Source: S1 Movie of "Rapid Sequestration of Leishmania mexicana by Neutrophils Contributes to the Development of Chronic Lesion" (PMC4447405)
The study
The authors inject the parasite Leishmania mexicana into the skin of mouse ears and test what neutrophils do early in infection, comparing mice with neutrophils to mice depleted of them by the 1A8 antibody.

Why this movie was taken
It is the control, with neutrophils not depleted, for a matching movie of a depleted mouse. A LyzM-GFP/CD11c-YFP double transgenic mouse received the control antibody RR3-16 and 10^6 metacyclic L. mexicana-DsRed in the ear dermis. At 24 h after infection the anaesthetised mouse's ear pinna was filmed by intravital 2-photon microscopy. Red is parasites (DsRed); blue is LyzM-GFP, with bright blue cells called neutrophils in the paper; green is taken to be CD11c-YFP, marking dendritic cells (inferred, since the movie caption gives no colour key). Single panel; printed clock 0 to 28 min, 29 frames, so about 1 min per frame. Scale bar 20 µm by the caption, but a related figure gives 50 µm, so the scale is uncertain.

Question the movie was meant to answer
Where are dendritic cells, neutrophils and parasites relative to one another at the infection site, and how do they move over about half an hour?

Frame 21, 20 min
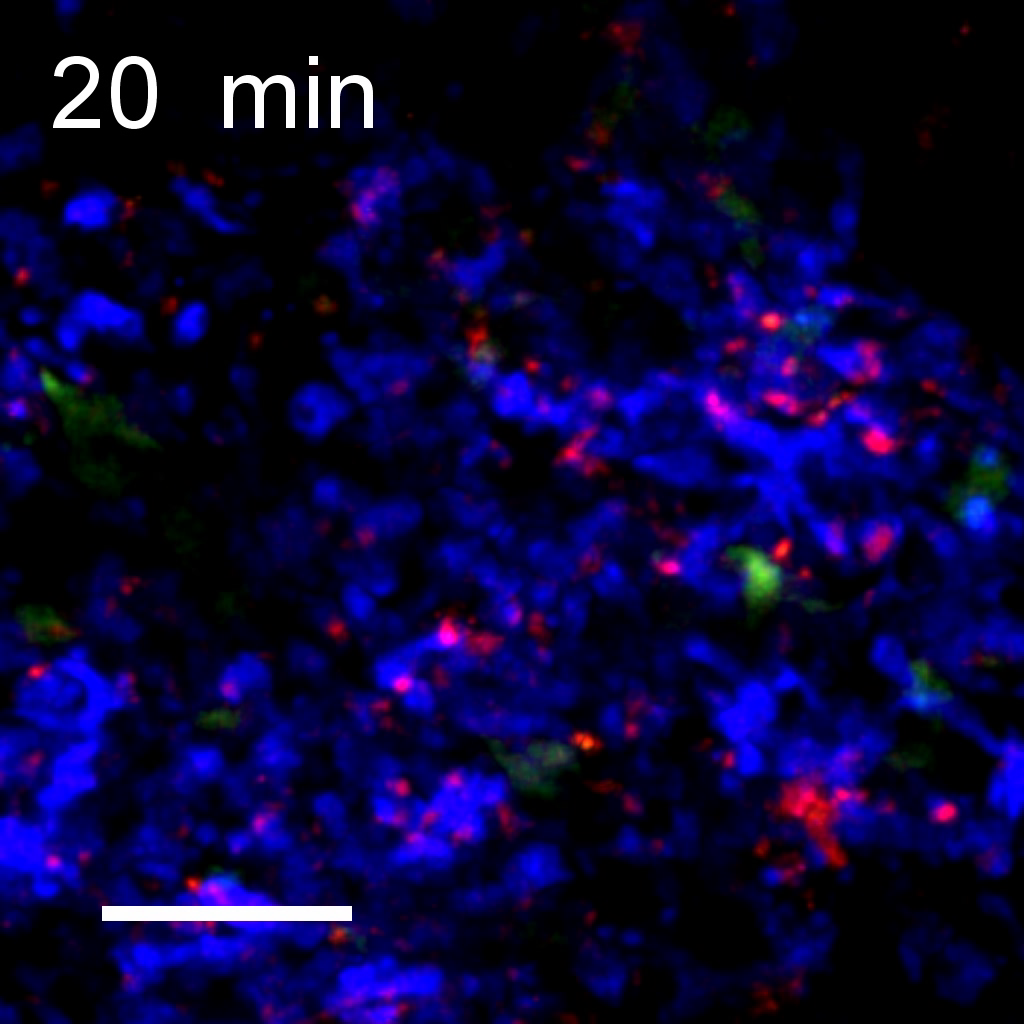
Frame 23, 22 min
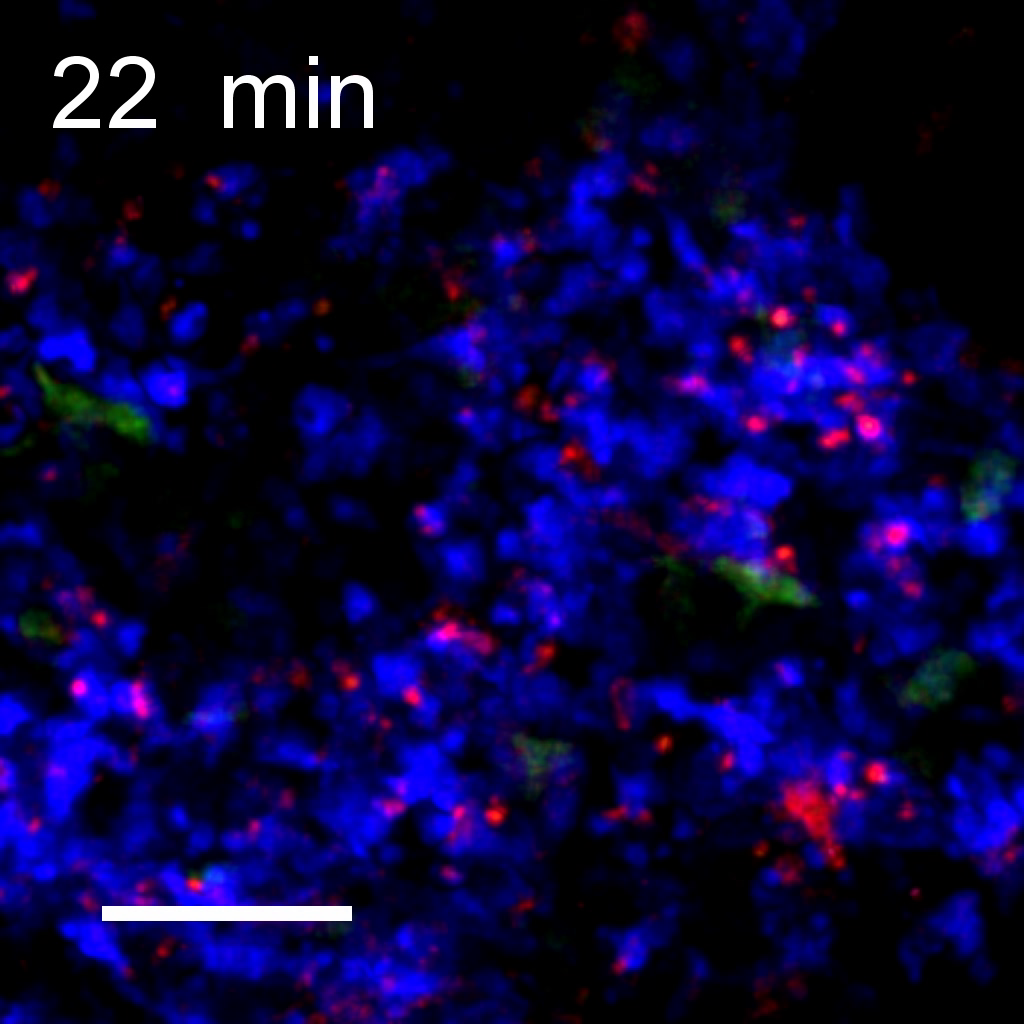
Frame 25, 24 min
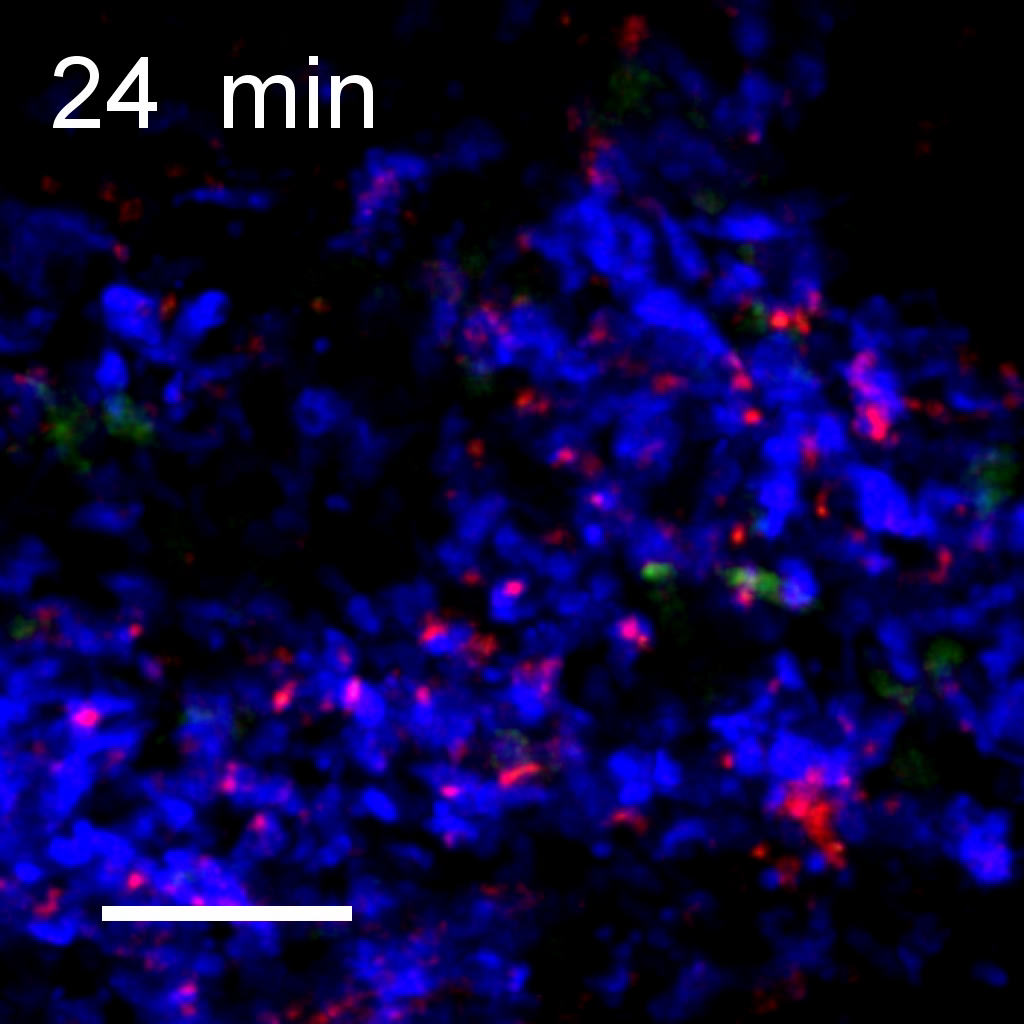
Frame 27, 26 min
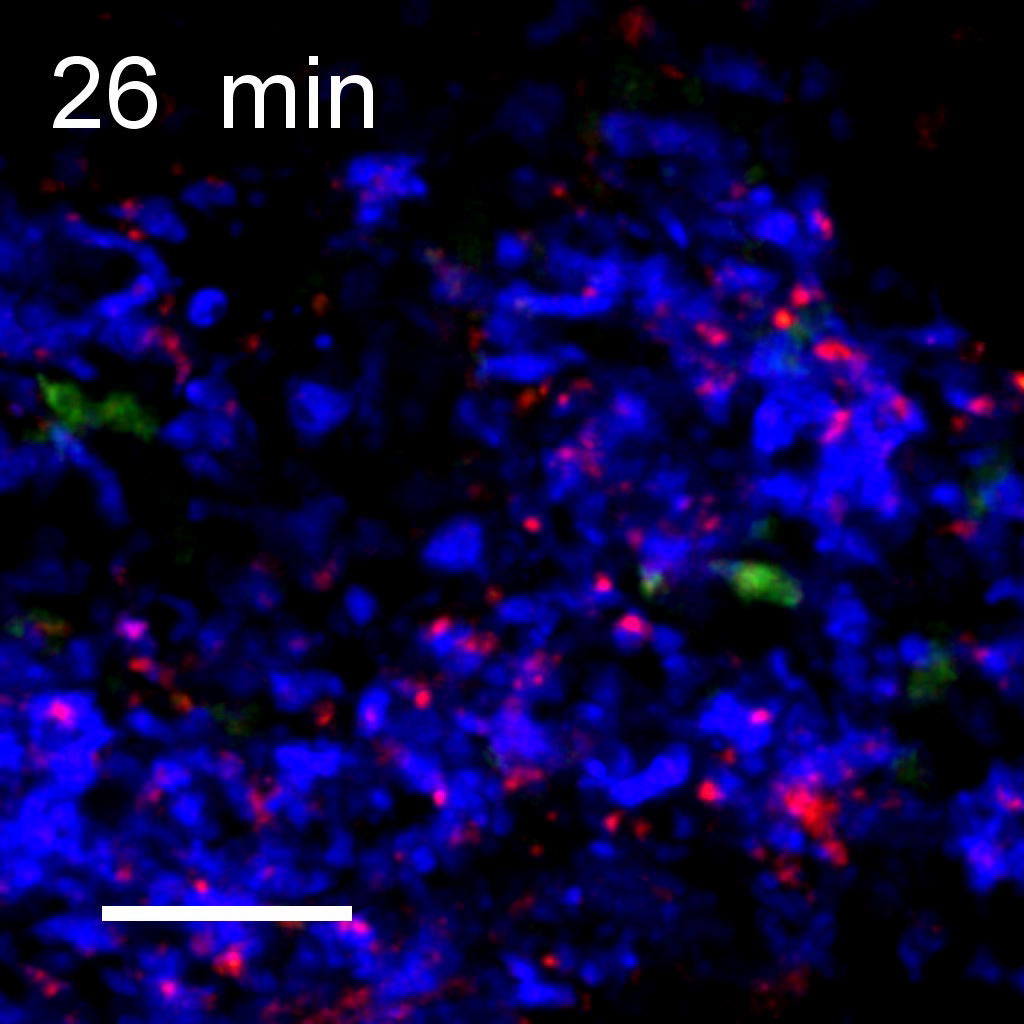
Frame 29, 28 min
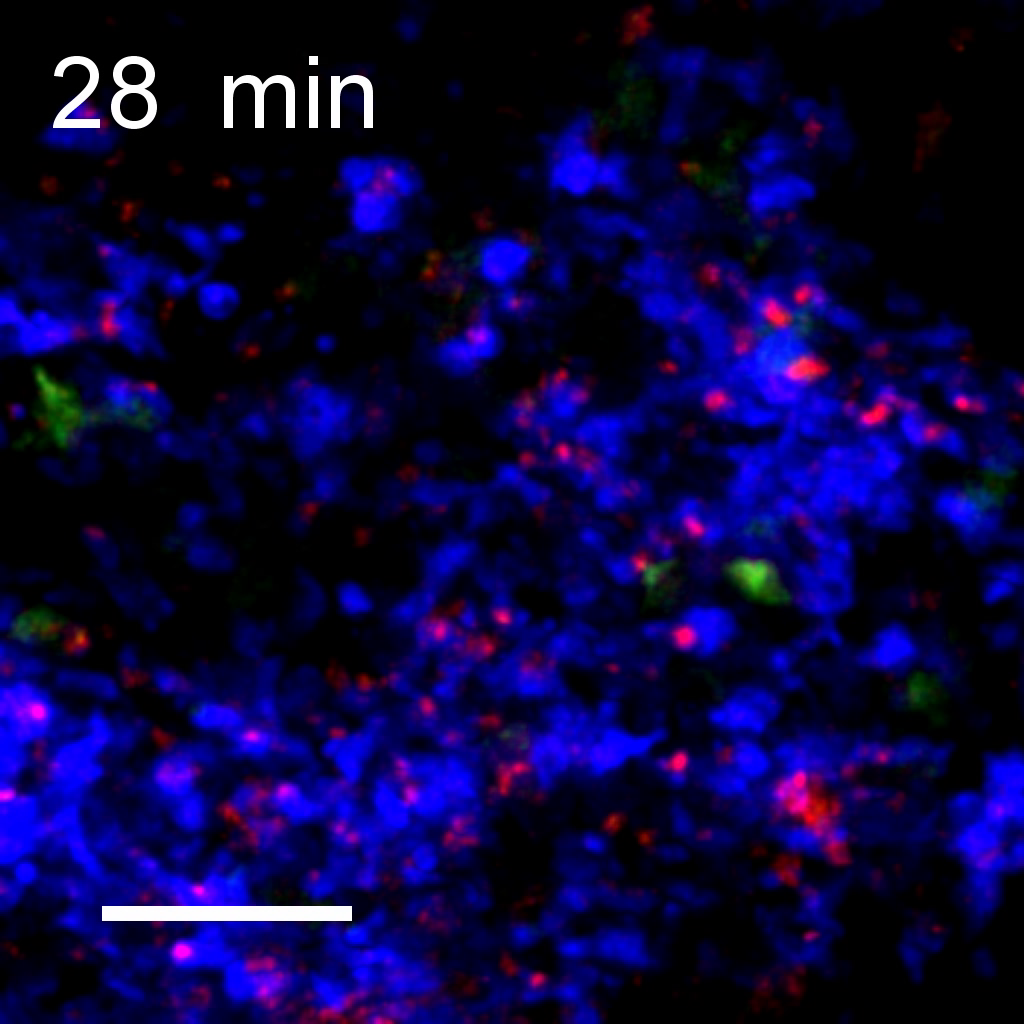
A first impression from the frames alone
A bright DsRed spot appears anchored to a faint CD11c-YFP cell for about nine frames inside the growing cluster. Seen: a compact, bright DsRed spot holds nearly the same place beside faint CD11c-YFP signal from about 20 to 28 min, and overlaps it at 23 min. LyzM-GFP cells and other DsRed spots rearrange around it. If this is one object, it is the longest plausible parasite-DC association in the close-up, and it qualifies the notes' statement that most DC contacts are brief. Inference: a weakly YFP-positive DC or monocyte-derived cell may already hold a parasite, making stable association a property of this hidden cell and not of the obvious bright DCs. Spot replacement or overlap in depth remains possible.

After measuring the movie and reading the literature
A parasite spot lingers beside a dendritic-like cell
In a mouse ear infected with Leishmania, one bright parasite spot stays for about nine minutes at the edge of one faintly labelled dendritic-type cell, but other spots stay as long or longer away from such cells, and the flattened movie cannot show whether the parasite is inside it.

The test that would decide this, depth-resolved enclosure, cannot be run on a flattened display movie. Two tests that could be run came out against a special hold by the YFP cell: the spot does not step with it, and spots beside YFP do not stay longer than others in this movie or in S3 and S4; only S2 hints at it.

What is seen is one spot at one cell. Dendritic cells are sparse in this neutrophil-filled site, and a saturated red spot near (780,318) is present in all of frames 20-29. It is nearly motionless at frames 23-28 while drift is small and neighbours rearrange. Random points are almost never occupied so long (0.08%), so a chain of passing parasites is unlikely. Faint YFP abuts the spot in nine of ten frames and overlaps it most at 23 min. Simple GFP bleed-through does not explain that YFP. The overlap is above blue-matched YFP-free spots on average, 28.7 against 7.2, though not clearly in frames 22, 28 and 29. It is the only one of 19 tracks in YFP-rich surroundings to last five frames or more.

Against a hold by this cell, five of the six longest spot tracks, 17-26 frames, have no YFP around them. The same spot probably stood still about 40 px away, already partly yellow, before any YFP touched it. Blue remains at the spot, and blue marks both neutrophils and many Ly6G-negative cells (S3 Fig). I put contact with or uptake by the YFP cell at about 45%, and another still carrier at about 45%. Cell type and the cause of stillness are untested, and the reader's general claim about weak-YFP cells rests on n=1.

The finding would not surprise. The source says DCs phagocytose L. mexicana in control mice, shows parasites in a CD11c-YFP cell (Fig 5A), and counts about 6% of infected cells as CD11c+ (Fig 3D). DCs that stop and keep L. major are known (PMC2583051), as is DC capture of infected neutrophils at 24 h (PMC3280984). Few monocyte-derived DCs are present in controls at day 3 (Fig 6), and Ly6C-high cells seldom carry CD11c in the first week of L. major infection, so a monocyte-derived carrier is less likely. Scale is uncertain: 20 um in the caption, 50 um in Fig 5B. What is left as new is one stay of about nine minutes.

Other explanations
1) Carried by another still cell (LyzM-GFP neutrophil or monocyte, or unlabelled) overlapping or touching the YFP cell: about 45%. For: blue 47-163 at the spot throughout; neutrophils are about 70% of infected cells in this condition (Fig 3D); 5 of 6 long tracks (17-26 frames) lie away from YFP (ring 0.1-1.6); probable stillness before YFP contact; by chance one of six long tracks would lie beside YFP about 22% of the time (inference from 19 of 463 tracks). Against: blue falls to about 50 at f24-27 while the spot stays; core green exceeds matched controls on average. 2) Succession of different spots: about 5%; against: a check and constant size and place. 3) Red-to-green crosstalk or autofluorescence: likely adds to the yellow, does not explain YFP outside the spot or the whole mean excess. 4) YFP there is GFP bleed-through: about 5%; a check against, but hidden unmixing cannot be ruled out. 5) Drift: excluded. Red is clipped, so brightness cannot be compared; red and blue means rise through the movie, so content or depth was changing.

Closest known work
Nearest: PMC4447405 (source, opened): parasites inside a CD11c-YFP cell at 24 h (Fig 5A); same parasite, reporter, time; differs: depleted mouse, still image. PMC2583051 (Ng 2008, passages opened): dermal CD11c-YFP DCs become immobile and keep L. major in vacuoles, about 70% of them at 2-3 h; same kind of stable association; differs in species, time and bright DCs. PMC3280984 (Ribeiro-Gomes 2012, passages opened): DCs are under 5% of infected cells in the first 24 h and 58% of infected DCs carry neutrophil MPO, so capture of an infected neutrophil is a known route; very few Ly6C-high cells are CD11c+ in the first week, which speaks against a monocyte-derived carrier at 24 h. PMC6211768 (Heyde 2018, passages opened): CD11c+ monocytes hold and pass on L. major weeks later. PMC8172142 (review, passages opened). Left as new: only the minutes-long stay of one L. mexicana spot at one faint YFP cell in a non-depleted mouse.

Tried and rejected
Longer stays beside YFP: not in S1 (1.79 v 1.57 frames, p=0.69), S3 or S4; weakly in S2. The S1 rank correlation (rho 0.14, p=0.003) is small and confounded by averaging over track length. Co-movement of spot and YFP: not found. Crosstalk: YFP-free spots are greener where blue is low (rho -0.35), so a blue-matched comparison was run; overlap exceeds it on average but not in every frame. Earlier history: (742,334) about f11-17, then (747,336), (753,334), (765,323) at f18-20; the close-up strip is consistent with one moving spot, but the f19-20 step is 16 px and the tracker broke there, so the link is probable only.

